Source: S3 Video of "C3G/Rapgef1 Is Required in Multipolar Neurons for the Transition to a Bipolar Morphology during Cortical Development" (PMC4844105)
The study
The authors ask what C3G (gene Rapgef1), an activator of the small GTPases Rap1A and Rap1B, does in the developing mouse cortex. They use conditional knockouts and live imaging of newborn neurons in brain slices.

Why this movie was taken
It is the wild-type control for slices carrying floxed Rapgef1. E13.5 brains were electroporated ex vivo with pTα-Cre, pTα-LPL-LynN-EGFP and pTα-LPL-H2B-mRFP, then cut into 300 µm coronal slices. The Tα1 promoter is active in early postmitotic neurons; Cre removes a stop cassette, so that scattered cells express the reporters. Green: LynN-EGFP (membrane-targeted, shows cell outline and processes). Red: H2B-mRFP (nuclei). Single panel; confocal maximum projection of 10 planes, 8–10 µm apart, one image every 30 min. The clock runs from 0.00 to 22.51 h; 0 h is 30 h after electroporation. The arrow labelled PIA points towards the pial surface (up); the ventricular zone is towards the bottom. Scale bar 20 µm.

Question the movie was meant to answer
How do the shape, processes and position of a labelled wild-type neuron change over the imaging period, if at all?

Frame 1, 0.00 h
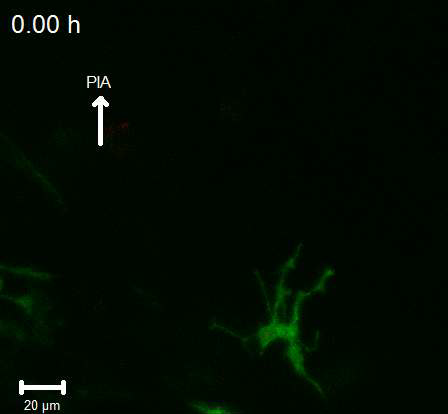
The labelled cell is a newborn cortical neuron in the multipolar stage, before it has committed to a single direction of travel. In the embryonic cortex, radial glia at the ventricle produce neurons that pause below the cortical plate and extend and retract several neurites. Other live imaging shows the usual order: one neurite suddenly elongates sideways through the intermediate zone and becomes the axon, the remaining short processes then turn into a pia-directed leading process, and the cell migrates along radial glia with the axon trailing (PMC4389351). Other work implicates Rap1 in the second step, partly by raising N-cadherin at the cell surface (PMC4231986). C3G helps load Rap1 with GTP, so this wild-type cell sets the baseline for judging C3G loss.

LynN-EGFP in the membrane outlines an irregular cell body with at least five processes. Two thick, knobbly ones reach pia-ward, the longer by about 35–40 µm, with a thinner one beside them. A thin neurite about 25 µm long runs sideways, and a stout, tapering one points toward the ventricular side. The neuron is thus biased toward the pia, but two similar candidates for leading process coexist. The swellings along them are probably sites of active remodelling. H2B-mRFP is only faint in the soma, so the nucleus is hard to place. One frame cannot show which neurite will win, or which, if any, will become the axon.

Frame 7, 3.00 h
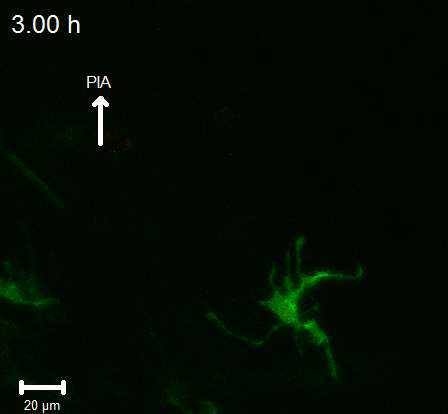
The neuron is still multipolar and is testing directions rather than committing to one, and the early pia-ward bias has not held. One of its two thick pia-ward processes shortens by 0.5 h while the other thickens; that one then collapses to a frayed stub by 1 h. Short-lived replacements follow, including one with a swollen tip at 1.5 h. Now a fan of slender neurites faces the pia, and the stoutest branch on that side bends sideways. Turnover within one or two frames probably reflects local actin and microtubule assembly and failed adhesion, before polarity signals stabilise one winner.

The exception is the long, thin sideways neurite, which persists throughout with its tip nearly fixed and its shaft lengthening. It may be anchored, and could be a future axon, but nothing here identifies it as one. The ventricular-side process thins and then becomes stout again. The soma shifts roughly 10 µm pia-ward, mostly by 2 h, without a stable leading process.

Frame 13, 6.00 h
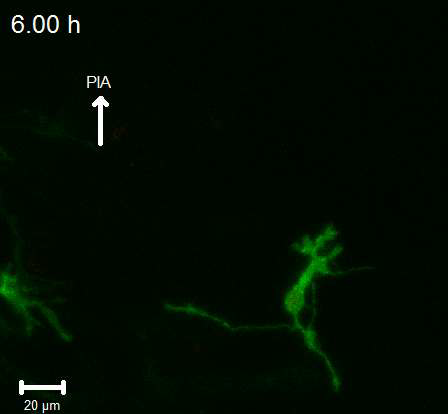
The neuron is now polarising at both ends: one pia-ward process has come to dominate, and the sideways neurite has begun to elongate. The dominant process did not come from the slender fan. The sideways-bent stout branch sprouts a bud at its elbow by 3.5 h, and that bud grows pia-ward with a swollen tip by 5 h, while its old sideways arm becomes a side branch that is only a thin thread by 6 h. The fan is gone by 5.5 h, as if the winner suppresses or outcompetes its rivals, probably by concentrating microtubules, membrane and adhesion. One fan neurite leaves a faint LynN-EGFP spot near where its tip had been, which stays put from 3.5 to 5.5 h, perhaps an adhesive remnant or an unresolved thread. At 6 h the dominant process splits into several short branches at its tip, so it is still exploring.

The soma turns pear-shaped and, with faint H2B-mRFP in it, advances about 5 µm, mainly between 4.5 and 5.5 h, as the trunk ahead of it forms.

The long sideways neurite lengthens by roughly 20 µm and its end thickens, which weakens my idea of an anchored tip and makes a future axon more plausible, though unproven. The ventricular-side process shortens to a bulb at 5–5.5 h, then re-extends, so the cell is not yet bipolar.

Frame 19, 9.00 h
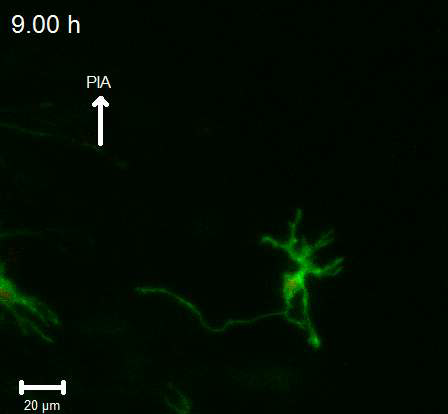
The neuron is drawing its soma up its pia-ward trunk while branches at the trunk's tip keep turning over. The soma advances about 7 µm, mostly by 7.5 h, whereas the point where the trunk branches hardly advances toward the pia, so the trunk between them shortens. H2B-mRFP stays inside the soma, so the nucleus travels too, probably drawn forward by actomyosin and microtubule motors.

The dominant process of 6 h therefore persists as a trunk; what is unstable is its tip. One branch lengthens obliquely pia-ward at 7 h but fades by 9 h, while new branches on the other side appear at 8 h and grow. Four now explore ahead, as if sampling directions from a common stem.

At the rear, the sideways neurite and ventricular-side process clearly share one stalk at 7 h. The sideways one splays and swells at its tip like a growth cone, then gains roughly 15 µm, mostly between 7 and 8 h, and now measures about 80 µm. The ventricular one reaches its furthest at 7.5 h, then withdraws by about 30 µm within an hour. This favours the sideways neurite as axon. A second strand, thin at 7.5 h, now runs to a bulb, though overlap in projection may confuse its origin.

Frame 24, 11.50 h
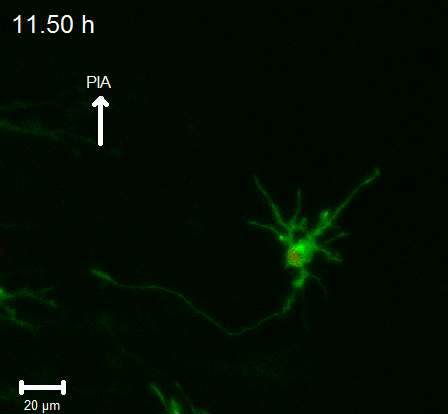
The neuron makes its clearest nuclear jump so far. From 9 to 11 h the nucleus, marked by H2B-mRFP, hardly advances, but by 10.5 h the soma rounds up behind a narrow neck and a membrane-rich swelling forms at the trunk's branch point. Within the half hour after 11 h, the nucleus moves about 11 µm pia-ward to roughly where that swelling lay. This resembles the saltatory nucleokinesis of other migrating neurons, where the dilation contains the centrosome and Golgi and the nucleus then follows (PMC5532600), but neither is labelled here.

The jump uses up the trunk: with the nucleus at the branch point, the branches that had crowned the trunk now fan directly from the soma, the longest slanting pia-ward after shortening at 11 h. The cell thus looks multipolar again in front, but as a result of moving forward rather than as a loss of direction.

The rear simplifies. The ventricular processes thin to faint threads, while the sideways neurite gains about 20 µm, mainly from 10 to 11 h, passes 100 µm in length, and now trails from one thick stalk. That strengthens its case as the axon.

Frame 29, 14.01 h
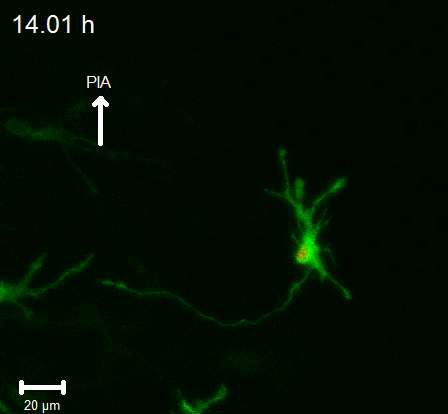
The neuron is swapping leading processes again and reshaping around the new one, while its nucleus rests between jumps. The long oblique branch shortens from 12 h and breaks down into short, thin neurites by 13 h. Meanwhile, a blunt, swollen-tipped branch present on the other side by 12.5 h thickens, forks by 13 h and lengthens. It now forms a stout shaft toward the pia, crowned by three bulb-tipped branches. The soma has narrowed to a spindle in line with it, yet the H2B-mRFP nucleus has barely advanced. Cytoskeleton and membrane are probably being redirected into this process before another pull on the nucleus.

The presumed axon stops gaining length: its tip withdraws by roughly 20 µm by 13.5 h, splays, then recovers most of that by 14 h. Its base thins and an earlier kink smooths out, as if an attachment or tension were released. A flank branch has meanwhile become a straight ventricular-side process, so the cell is elongated but not strictly bipolar.

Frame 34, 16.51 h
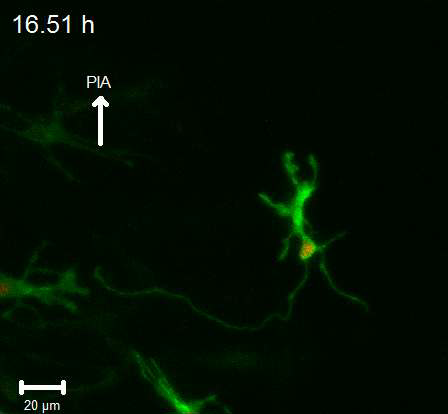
The neuron becomes nearly bipolar, then shifts membrane and probably cytoplasm into its leading process ahead of a nucleus that stays put. The oblique rival extends at 14.5 h but collapses to a thread by 15 h, while the other branch thickens into a single leading process reaching about 50 µm by 15.5 h. By 16.5 h only its slender tip has withdrawn: the thick trunk stays in place and ends in short branches, with another on its flank. Locomoting cortical neurons in other work likewise extend and shorten the leading process repeatedly (PMC4389351), so this tip turnover need not mean lost polarity.

LynN-EGFP now fills a swollen shaft ahead of a narrow neck, and little of it surrounds the H2B-mRFP nucleus, which advances only about 2 µm. This resembles the dilation before the 11 h jump, so the cell may be preparing another, but none has occurred yet.

The ventricular-side process lengthens by about 10 µm and thins. The presumed axon advances to overlap a neighbour's process at 14.5 h, then retreats by 16 h; projection cannot show whether they touched. Its persistence beside such turnover still favours axonal identity.

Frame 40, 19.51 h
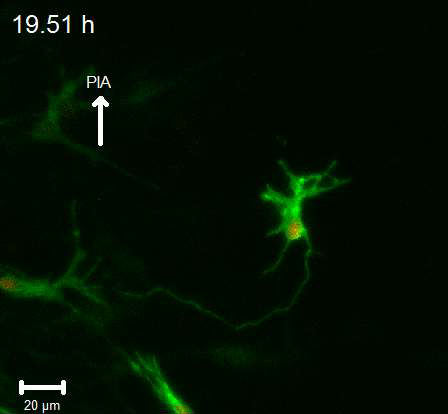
The neuron carries out the nuclear move its forward swelling had hinted at, then stalls and rebuilds the tip of its leading process. Between 16.5 and 17 h the H2B-mRFP nucleus advances about 6 µm pia-ward into the neck, which widens into a soma. It then gains only about 2 µm by 19.5 h. This second dilation-then-jump sequence supports saltatory nucleokinesis, though motors and centrosome remain unseen.

The leading process reaches roughly 45 µm by 18 h. Its outer branch then thins and withdraws by 18.5 h, leaving faint membrane remnants, but the thick trunk persists through 19.5 h. Oblique neighbours spread from its top into a looped, web-like tuft and the flank branch thickens, so the front is one trunk with a branched head.

As the nucleus jumps, the old ventricular-side process shortens sharply; it swells to a bulb at 18 h and dwindles to a spur by 19.5 h. A rear flank branch, already long at 17 h, swells to a bulb at 17.5 h and later thins.

The presumed axon again overlaps the neighbour by 18 h, then withdraws. Its base is hard to trace to the soma at 17–17.5 h, then shares a stalk with the dwindling ventricular-side process by 18.5 h. Its shaft straightens into taut segments meeting at a bend, perhaps a local attachment.

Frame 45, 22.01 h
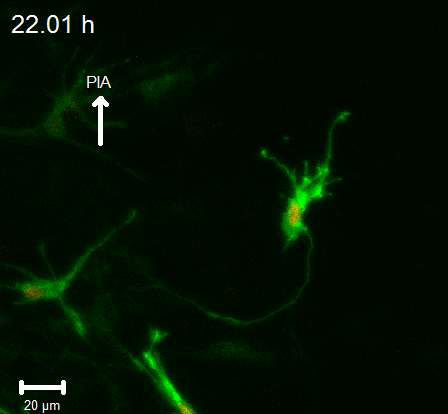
The neuron makes a third, smaller nuclear move up its trunk, then rests while the branched head of the leading process sends out a new extension. Between 19.5 and 20 h the H2B-mRFP nucleus advances about 5 µm into the membrane-rich trunk, shortening it. It gains only about 2 µm by 21 h, elongates along the soma and then stalls. As at 11 h, the nucleus moves toward a branch point, so a branched tip does not prevent the move.

The web-like tuft condenses into short branches by 21 h. Two longer processes emerge from it by 21.5 h: the oblique one retracts, while the other gains about 13 µm in the next half hour, its swollen tip now some 45 µm pia-ward of the nucleus. A second bulb-tipped branch keeps its tip almost fixed from 21 h, perhaps adhering.

At the rear, the old ventricular-side spur is gone. The former rear flank branch now points toward the ventricle; it shortens, bulges, re-extends at 21.5 h and retracts again, leaving a tapered rear. The presumed axon is then the only long neurite behind the soma. Its distal end fades, possibly by leaving the imaged depth. Its bend smooths into a curve, which weakens my idea of a lasting attachment there.

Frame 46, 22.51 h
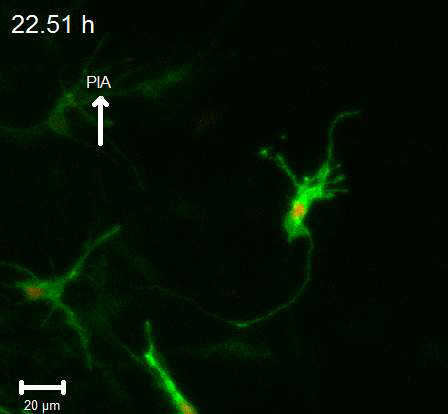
The neuron ends the movie between nuclear jumps, still exploring ahead. Its H2B-mRFP nucleus becomes rounder, as if a stretching force had eased, and shifts only about 2 µm toward a thick, membrane-rich region, so another jump may be being prepared but is not seen.

The newest extension of the leading process stops gaining ground toward the pia: its tip loses its swelling, thins and turns sideways by about 6 µm. The opposite branch thins or breaks near its end, leaving a LynN-EGFP spot where its bulb was. That fits my guess that the bulb adhered, though a strand too thin to detect could still link them. Small bulb-tipped branches on the other flank lengthen.

The presumed axon persists, with a compact swelling at its bend, perhaps membrane cargo or a local contact.

In all, this wild-type cell has advanced roughly 55 µm, partly in bursts. It ends with a short, thick, branched pia-ward process ahead and one long trailing neurite behind: polarised, although its leading tip never settles into a single branch.

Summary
This newborn neuron passes from a multipolar form to a polarised, migrating one: it grows one long trailing neurite, builds a pia-ward trunk with a restless branched tip, and moves its nucleus up that trunk partly in bursts. At 0 h it is multipolar, and its early branches turn over within 30–60 min. From 3.5 h the sideways neurite begins to elongate, and by 6 h one thick pia-ward process stands above a pear-shaped soma. Its tip keeps branching, but its trunk lasts until the nucleus moves into it.

The H2B-mRFP nucleus makes its clearest jumps of about 11 µm at 11–11.5 h, 6 µm at 16.5–17 h and 5 µm at 19.5–20 h. Membrane-rich regions lie ahead of it before each, most distinctly before the first two. The first jump carries the nucleus to the trunk's branch point, so branches briefly fan from the soma; a new trunk forms by 14 h and persists through the next two jumps, shortening as the nucleus enters it. Between jumps the nucleus rests or creeps. It advances about 55 µm in all.

The sideways neurite grows from about 25 µm to 65 µm by 6 h and 100 µm by 11 h, then fluctuates around 95–125 µm in most frames, so it is probably the axon. Elongating a sideways axon first, then a pia-ward leading process, is the order seen in other live imaging (PMC4389351); here the two overlap. Actomyosin, microtubules and adhesion presumably drive all this, but neither they nor Rap1 activity is visible.

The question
The neuron changes all three features. Its shape passes from multipolar (0 h) to pear-shaped with one trunk (6 h), briefly fan-fronted after the first jump (11.5 h), spindle-like (14.01 h) and nearly bipolar (15.5 h); it then keeps a trunk with a branched tip and a trailing neurite to the end. Tip branches and rear side processes come and go, whereas the presumed axon lasts. The soma advances toward the pia, partly stepwise.

The movie answers clearly for this cell's shape and position. If a branched tip is allowed, as in another wild-type neuron from the same study, the multipolar-to-bipolar transition is largely made by about 15 h; it is not complete in the strict sense, because extra rear processes remain until about 22 h. Axon identity rests on length, persistence and trailing position, since no axon marker is present. One cell cannot define wild-type behaviour or show what C3G does.

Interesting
1. The lowest point of the presumed axon stays at nearly one depth (within about 5 µm) from 6 to 22.51 h but wanders about 13 µm sideways, while the soma moves about 40 µm away and the shaft between them doubles from about 35 to 68 µm. The shaft is therefore probably held along its length by surrounding tissue rather than pinned at one point. From 12 h its total visible length no longer rises steadily, so some of the new shaft behind the soma may be offset by withdrawal at the far end, although that end also fades. Moderate to low confidence. Cut the shaft and watch for recoil; label axon membrane, adhesion proteins and neighbouring axons.

2. Membrane spots remain where pia-ward processes withdrew. One stays within about 2 µm of one place from 3.5 to 5.5 h, another from 18.5 to 22.51 h. They could be adhesive remnants, migrasome-like structures or unresolved threads. Moderate confidence that they stay put, low on what they are. Test with faster, finer z-imaging, electron microscopy and N-cadherin labelling.

3. The branch point of the trunk hardly advances from 6 to 11 h, and the first jump takes the nucleus to it. The branched head may act as a holdfast toward which the nucleus is pulled, after which a new trunk must form. I am confident of the sequence here, but not of the mechanism or its generality. Track many wild-type and Rapgef1-deficient cells with centrosome, myosin and Rap1-activity reporters, and ablate the trunk or single tip branches before jumps.

